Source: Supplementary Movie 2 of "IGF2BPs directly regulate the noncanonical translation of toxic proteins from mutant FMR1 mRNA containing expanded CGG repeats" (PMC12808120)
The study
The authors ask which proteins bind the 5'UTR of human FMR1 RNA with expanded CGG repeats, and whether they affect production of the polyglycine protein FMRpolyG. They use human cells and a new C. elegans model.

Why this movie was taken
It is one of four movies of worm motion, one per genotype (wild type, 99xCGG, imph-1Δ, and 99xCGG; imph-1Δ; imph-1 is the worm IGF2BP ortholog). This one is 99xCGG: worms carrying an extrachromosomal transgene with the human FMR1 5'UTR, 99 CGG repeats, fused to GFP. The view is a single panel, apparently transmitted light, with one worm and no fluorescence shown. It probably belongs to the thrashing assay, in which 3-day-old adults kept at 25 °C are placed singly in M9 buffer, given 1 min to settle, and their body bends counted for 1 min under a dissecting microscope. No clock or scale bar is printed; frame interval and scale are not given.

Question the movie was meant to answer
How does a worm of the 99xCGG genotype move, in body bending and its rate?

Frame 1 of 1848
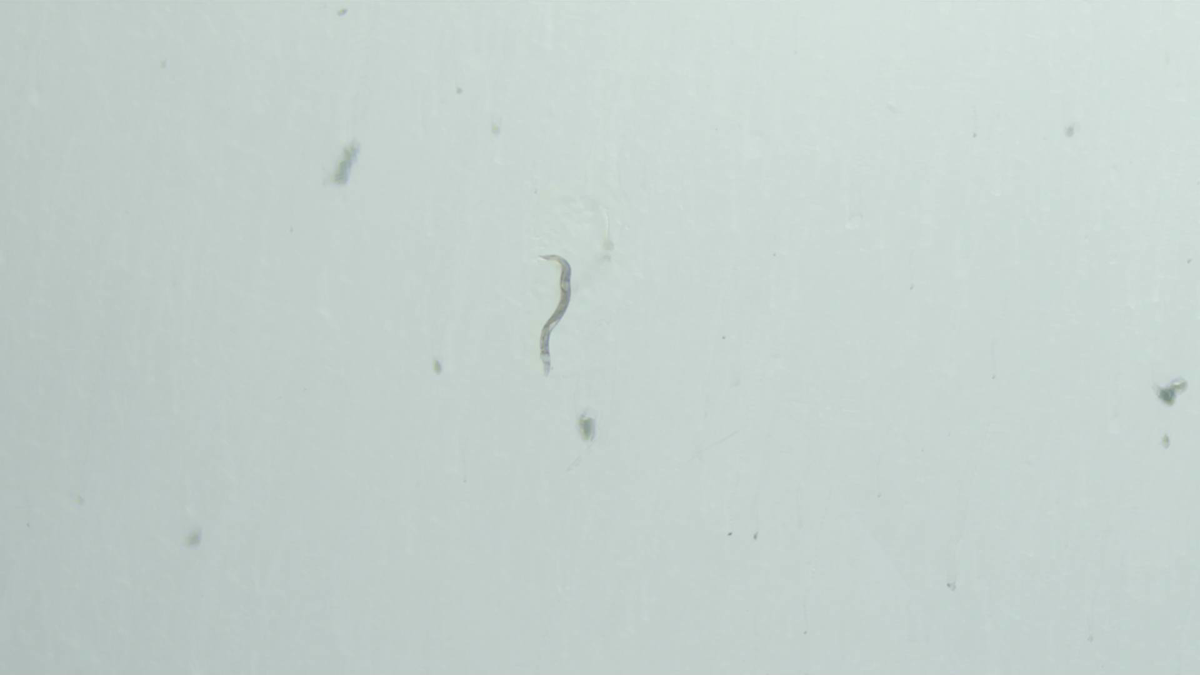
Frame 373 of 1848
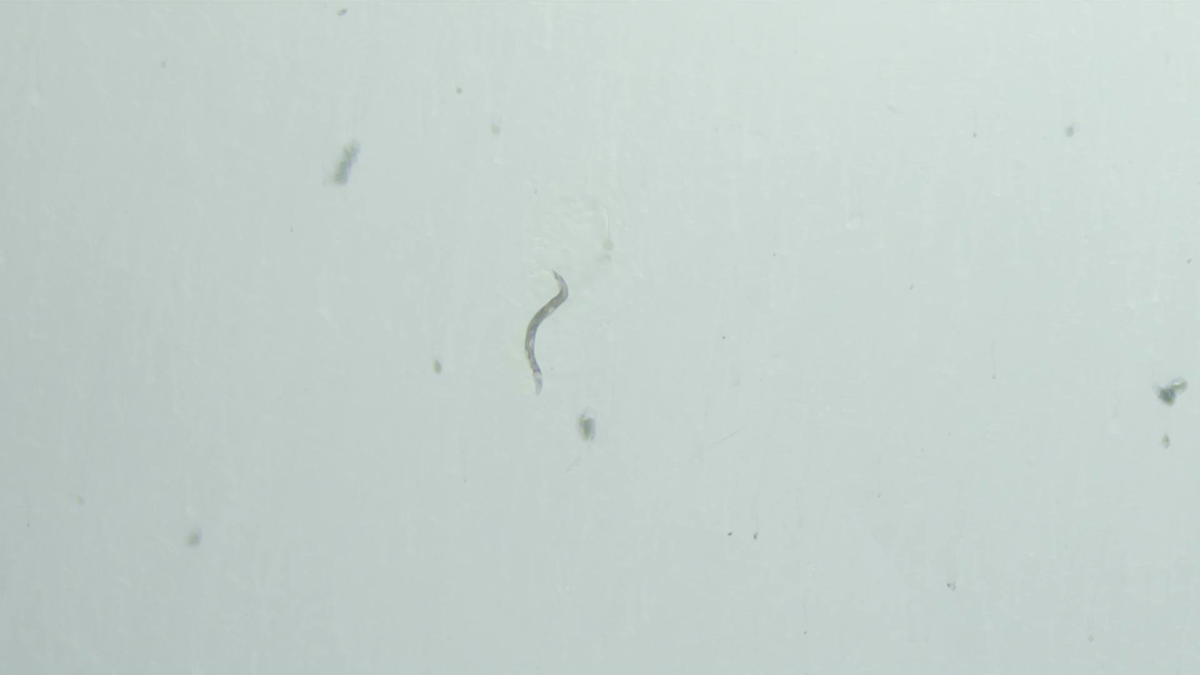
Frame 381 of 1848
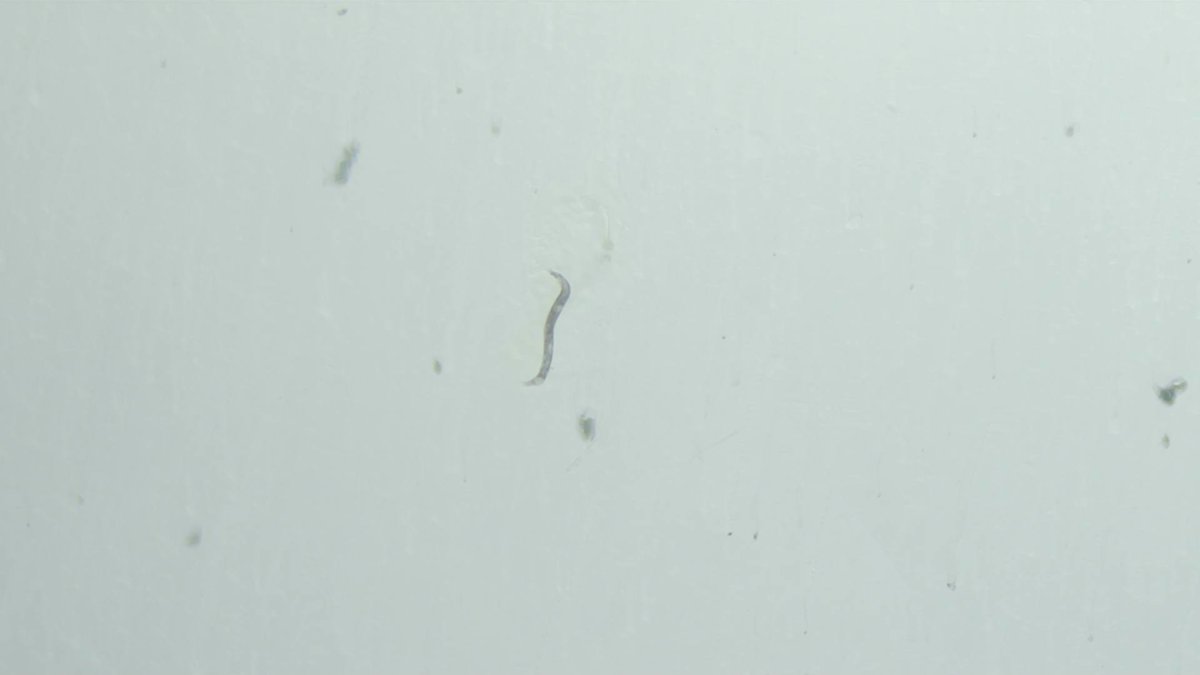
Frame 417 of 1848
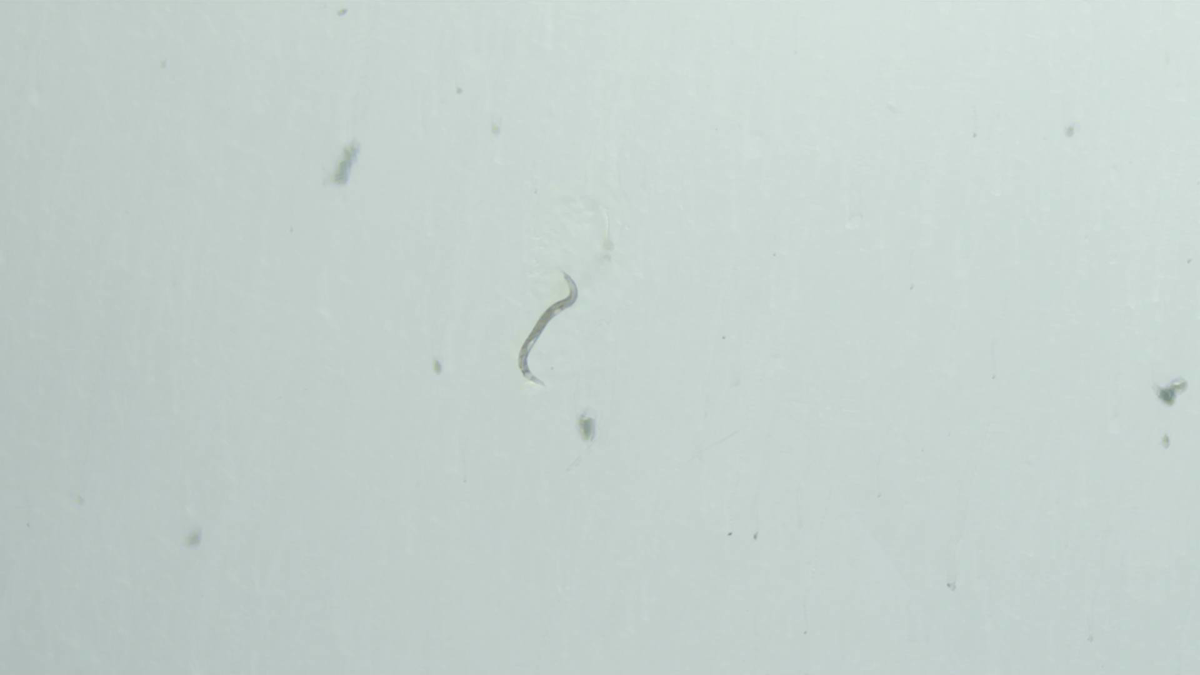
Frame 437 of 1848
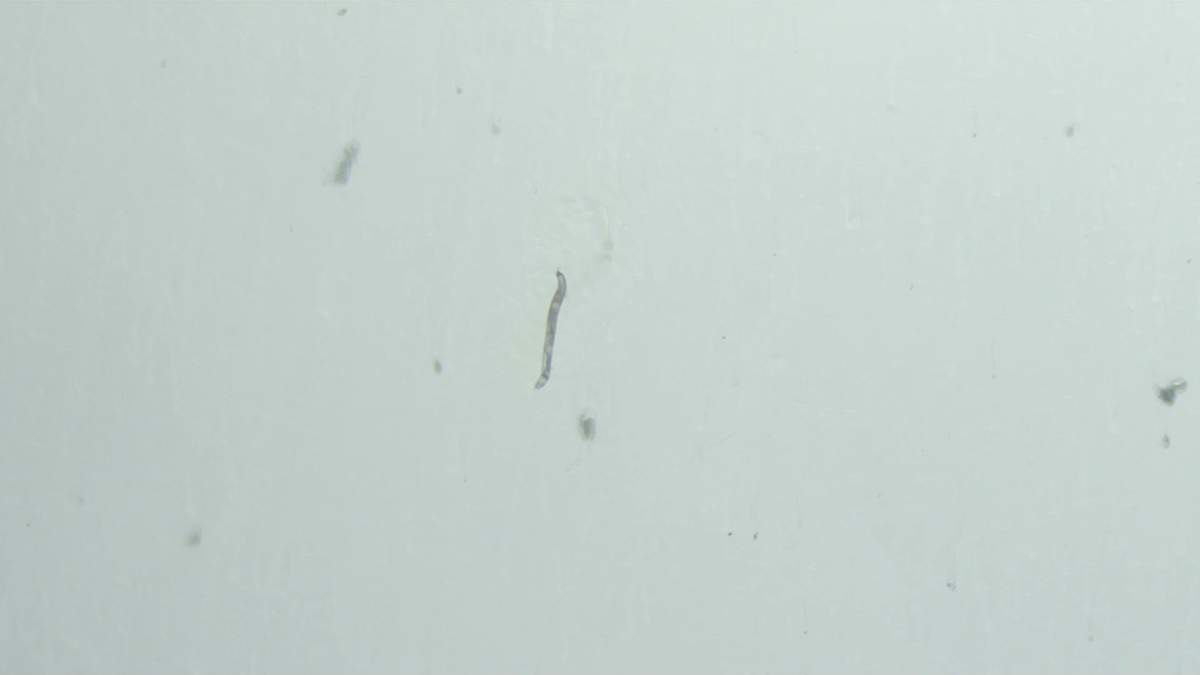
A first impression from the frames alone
Posterior body holds a one-sided hook that never reverses while the head oscillates. Seen: the tail hook stays on one side through about 34 head cycles (e.g. frames 1, 156, 363, 725, 1139, 1577, 1813), usually at 80-110 degrees and at about the same place along the body. It is not rigid, because its angle drifts slowly and it deepens when the mid-body bends the same way. Known: forward locomotion normally alternates the sides along the whole body, and excitatory and inhibitory motor neurons serve local muscle. Inference: this could be a lasting local imbalance of drive, such as lost inhibition on the hook side, weak muscle on the opposite side, or patchy transgene load. A structural kink, old injury or adhesion could look the same. The background predicts slower bending, not a side-locked tail.

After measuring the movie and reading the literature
Worm's tail stays hooked while head swims
In the one filmed worm carrying the expanded human CGG repeat, the head end keeps bending from side to side but the tail stays hooked towards one side for the whole movie, whereas the tails of the three comparison worms swing both ways.

A swimming C. elegans normally bends its tail to one side and then the other as each wave arrives from the head. The single 99xCGG worm filmed here does not. Whether the transgene is the cause cannot be tested: there is one worm per genotype, no sibling or short-repeat control, and no relaxed worm.

Its blunt, clear head end swings through about 36 cycles, while its thin pointed tail stays hooked to one side in 462 of 462 kept frames. The bend at 70-90% of body length averages 76 degrees (SD 9); the head changes sign 72 times. Tails of the other three worms alternate (0 of 3 locked), with longest one-sided runs of 20-60 frames in the analysed windows.

The hook sits at the end of a fading wave. Rhythmic bending is 38 degrees near the head, 13 at mid-body and 3.5-5.6 in the last 40%. Just ahead of the hook the body wanders slowly to either side, so only about the last quarter to third is locked. A trace of head rhythm remains in the tail (coherence 0.39, chance limit 0.29), but coherence is a poor guide here: Movie 3, with a plainly swinging tail, gives 0.11.

Two parts of the first report change. The hook does not deepen with mid-body bending (correlation -0.02). And it is not constant: around frame 437 it drops to 24 degrees, then returns on the same side. The worm shortens in view and its anterior brightness pattern flips, which suggests a roll. The posterior pattern did not flip, so a real partial opening remains possible.

The mechanism stays open. Sustained one-sided drive, weak opposing muscle, general sickness and a structural kink all fit. Slow drift and the possible opening favour something not fully rigid; the steady apex favours a set bend. A fixed tether is unlikely because the tail drifts steadily. Local transgene load has no support in the published images, which show FMRpolyG-GFP only in the head. The double-mutant worm's mobile tail could mean rescue, individual variation, or a chance injury in this worm.

Fig. 7F reports reduced thrashing; the figures, supplements and passages I read give no tail posture. The nearest precedent is a promoter-repeat transgene in which the front moves while the tail stays frozen in a curve on backward crawling (PMC3842965). What is left as new is that posture in forward swimming, in one CGG-repeat worm. It is mainly a caution: a thrash defined as head, mid-body and tail forming a 'C' is hard to apply to a worm whose tail cannot reverse. Scoring tail alternation in many worms would settle it.

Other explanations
1. Structural kink, old injury or moulting/body-shape defect (about 0.35). For: fixed apex, never reverses, low variance. Against: slow drift, and possible partial opening at frame 437. It would not by itself explain why the wave fades from about 40% of length. Not excluded.
2. Tail stuck to debris or plate (about 0.1). For: the worm pivots around its tail and moves little. Against: tail tip and apex drift steadily, tail y about 257 to 335 px. A dragged sticky particle is not excluded.
3. Tracking or projection artefact (under 0.03 for the hook itself). It is obvious by eye. Projection may explain the shallow episode near frame 437, but this is not settled.
4. Male tail curl (under 0.05). Against: thin, smoothly pointed tail, no visible fan; sex is not stated for the thrashing worms in the passages read.
5. General sickness or early ageing paralysis (about 0.4; overlaps the best explanation). For: head rhythm is slow too, 51 frames per cycle against 21 in wild type, and 99xCGG worms live short lives. Cannot be separated from a specific lesion.
6. High-copy array or muscle mCherry marker rather than the repeat (about 0.2). Plasmid 100 ng/ul plus Pmyo-3::mCherry; no short-repeat control in the passages read. Against: the 1 filmed 99xCGG; imph-1 deletion worm has a mobile tail, although an extrachromosomal array may vary between animals.

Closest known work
Nearest: PMC3842965 (opened). Arrays carrying hlh-17 promoter repeats give a ventral coiler phenotype, one criterion being that 'the anterior section of the body continued moving while the tail remained frozen in an abnormal curved position (tail paralysis)'. Same: transgenic worm, moving front, tail frozen in a curve. Differs: on backward crawling after touch, known ventral, copy-number dependent, not CGG/FMRpolyG. Left as new: the posture persists through forward swimming, for a whole movie, in 1 worm with a CGG-repeat transgene.
PMC6173582 (opened): inhibiting or ablating AS motor neurons gives a strong bias to uniform ventral muscle activation, likely to disrupt the body wave. Differs: not confined to the tail.
PMC4102393 (opened): CeleST defines swim Asymmetry and Attenuation (100% = head active, tail not moving); asymmetry rises with age, attenuation changes little. Differs: no tail hook in the passages read.
PMC7986531 (opened): loss of GABA transmission slows swimming; no tail hook in the passages read.
PMC5345860 (opened): huntingtin in muscle assayed by thrashing, counted by head crossings; no posterior locking in the passages read.
PMC12761148 (abstract seen in search only): ageing worms have increased body curvature, with GABA motor neurons implicated.

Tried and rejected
Hook deepening with mid-body bend: correlation -0.02, rejected. Hook opening near frame 437: a roll is supported for the anterior body, but posterior brightness did not flip, so left open. Coherence as a discriminator: dropped, because Movie 3 gives 0.11 despite a swinging tail. Repeated frames: whole-frame differences flagged 443 near-duplicates because the scene is static; the local test found none. Fixed tether: tail drifts steadily. Held tail bend in Movie 4, frames 1270-1420: on viewing, a thin tail tip that still flexes and changes sides. Dorsal or ventral side from clear body patches: not reliable. Early Movie 1 (debris) and parts of Movie 4 were left out of the spectral and run-length comparisons. Head-tail orientation in Movie 3 was not settled, but both ends alternate there. First tracking attempt returned nothing and was rewritten.

